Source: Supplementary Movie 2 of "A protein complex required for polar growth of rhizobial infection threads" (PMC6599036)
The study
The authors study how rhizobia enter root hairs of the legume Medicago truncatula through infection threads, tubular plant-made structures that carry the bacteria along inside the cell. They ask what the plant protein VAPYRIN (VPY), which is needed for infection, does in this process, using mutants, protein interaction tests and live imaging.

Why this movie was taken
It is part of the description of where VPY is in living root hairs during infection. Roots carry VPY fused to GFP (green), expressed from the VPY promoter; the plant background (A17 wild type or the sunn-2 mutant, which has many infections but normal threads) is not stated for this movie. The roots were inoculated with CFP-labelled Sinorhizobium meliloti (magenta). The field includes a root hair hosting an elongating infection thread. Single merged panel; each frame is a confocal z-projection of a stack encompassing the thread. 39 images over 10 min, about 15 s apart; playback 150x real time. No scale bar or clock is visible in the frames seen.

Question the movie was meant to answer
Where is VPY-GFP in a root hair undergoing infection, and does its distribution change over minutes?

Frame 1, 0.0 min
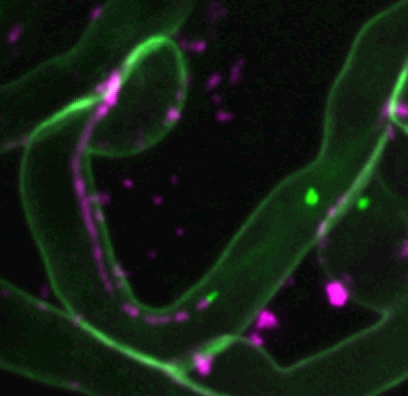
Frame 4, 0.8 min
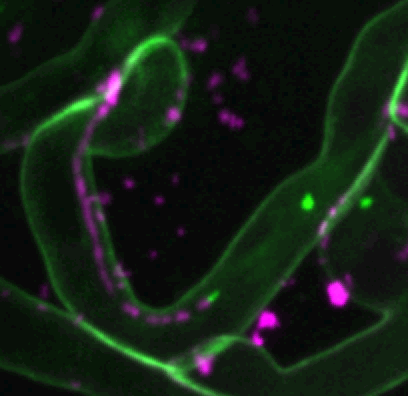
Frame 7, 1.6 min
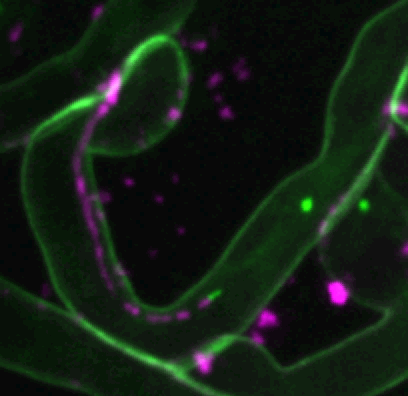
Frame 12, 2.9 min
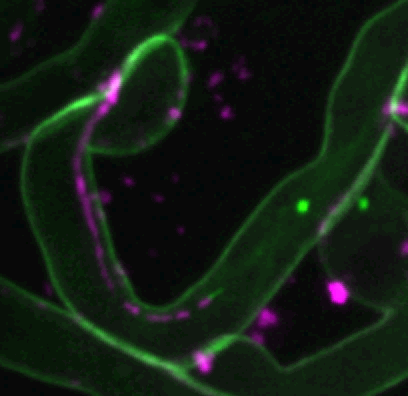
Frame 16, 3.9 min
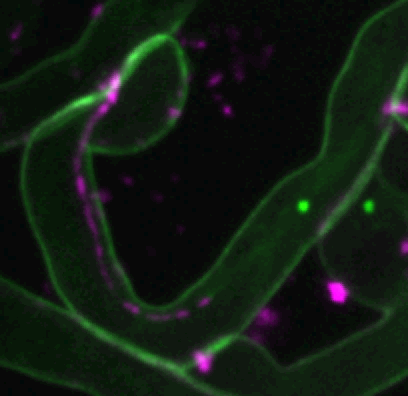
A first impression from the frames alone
VPY-GFP front runs ahead of the thread's leading bacterium while the bacterium stays still. Seen: the compact VPY-GFP cap on the leading bacterium is drawn into a thin line along the hair axis. By about 6.3 min the line reaches nearly three bacterial lengths ahead, a gain of nearly two over the start. The leading bacterium shows no movement beyond the small field drift. Outside bacteria stay about equally sharp from 4.7 to 6.1 min while the front gains, so focus alone does not explain it. Known: infection threads can have a bacteria-free end that bacteria fill later. Inference: this could be a fast step of thread growth, VPY spreading along a thread end already present, or VPY drawn along a cytoplasmic or membrane strand. A protein front that uncouples from bacteria within minutes goes beyond a static 'tip label'.

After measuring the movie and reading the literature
VAPYRIN stretches ahead of stationary bacteria, then separates
In the one infected root hair filmed, a plant infection protein capping the leading bacterium stretches within minutes into a thin line and then shrinks to a small moving dot while the bacterium stays still; the paper briefly describes the extension and cites this same movie.

Two limits come first. This is one event at one thread tip, and no wall, membrane, cytoskeleton or bright-field channel shows what the protein moves along.

An infection thread carries rhizobia down a root hair, and VAPYRIN marks its tip. Here the GFP-tagged protein starts as a bright cap in front of the leading bacterium. The first reader saw the cap drawn into a line while the bacterium stayed still, and that is right. The front goes from 19 to 43 px ahead of the bacterium's centre by 6.3 min, about 3.6 µm with the stated 60 µm field, or two bacterial lengths. The bacterium moves no more than about 1 px. The result holds across four thresholds and two registrations, except in one dim frame.

Focus softens around frames 10-18, so the onset cannot be timed. But frames 4 and 22 match in sharpness and brightness, and the line is about eight times stronger in the second.

Afterwards the signal beside the bacterium fades and the rest gathers into a dot about 35 px ahead. The dot steps back once, by about 0.9 µm, then returns and shifts sideways. The tip pool ends at about a tenth of its start, against about half for a dot in a neighbouring hair.

The front runs at about 50 µm per hour. Threads and their leading bacteria advance at about 4-5 µm per hour. With the backward step, this makes a burst of thread growth unlikely. I infer that VAPYRIN ran off the cap along a cytoplasmic strand; a bridge and microtubules are known to join thread tip and nucleus. The evidence is incomplete. The line's direction hardly separates the nuclear dot from the hair axis, and the nuclear dot did not move in step with the front. Sliding along an empty thread end remains the main rival, because the paper shows VAPYRIN at the tips of tubes not yet filled by bacteria. My test for such a tube failed its positive control.

The paper already says the tip assembly is highly dynamic and sometimes extends into the cytoplasm, citing this movie. Its figures show puncta ahead of bacteria and puncta moving or fusing within minutes. Not found there are the rate, the still bacterium, the separation and the backward step. The only other movie has no thread and no line. The observation is sound; its core is already reported.

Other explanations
1. VPY slides along a bacteria-free thread end already present: about 28%. For: Fig 3e and Supp Fig 4 show VPY at a tube tip ahead of rhizobia (4, 12). Test: dark exclusion stripe in the cytoplasm. None ahead of the bacterium (early +24 to +36 px, late +10 to +26 px), but the known thread segment shows only a shallow one early and none late, so the test failed its own control and is inconclusive (23). Against: the single backward step (33).
2. Burst of thread-tip growth: about 5%. For: starts at the tip, on the thread axis. Against: speed, backward step, loss of signal. Needs a wall or membrane marker; cannot be run here.
3. Focus or z artefact for the whole effect: about 5%. Focus distorts timing at f10-18. Against: matched f4 and f22 differ about eightfold (17). A strand tilting within or out of the stack needs raw stacks; cannot be run here.
4. Others (about 2%): drift or bacterial movement rejected (5, 11, 33). Bleaching cannot make a line; it may explain part of the later loss.

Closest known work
Nearest: PMC6599036 (opened, source). Same: the same event in one sentence and this movie, with stills of VPY ahead of bacteria. Left as new: rate, still bacterium, fading beside the bacterium and one backward step, all from 1 event.
PMC9991063 (RPG; passages opened, 19, 26): RPG co-localizes with VPY in tip and perinuclear puncta; a patch lies ahead of bacteria; microtubules connect tip and nucleus. No minute-scale stretching in those passages.
PMC12961261 (passages opened, 22, 25): leading bacteria 3.8 ± 1.7 µm/h; no VPY.
PMC6558636 (passages opened, 24): mobile Vapyrin-bodies with stop-and-go movement, no infection threads.
PMC9931111: search result opening only.

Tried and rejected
Drift and bacterial movement: excluded by two registrations (5, 11, 33). Threshold choice: result holds at four thresholds except in dim f17 (33). Focus: dip at f10-18 conceded, but matched frames differ (17). Saturation: the same-hair nuclear dot is clipped, so the dot in a neighbouring hair was the control (11). Dark-stripe test for an existing tube: failed its positive control, inconclusive (23). Line pointing at the nuclear dot: too close to the hair axis to be strong evidence (33). Nuclear dot moving with the front: not seen (17). Movie 1: no line (18). Literature searches found nothing closer (15, 16, 20, 21, 28). My earlier guessed scale of 0.17 µm/px is replaced by the stated field size (37).

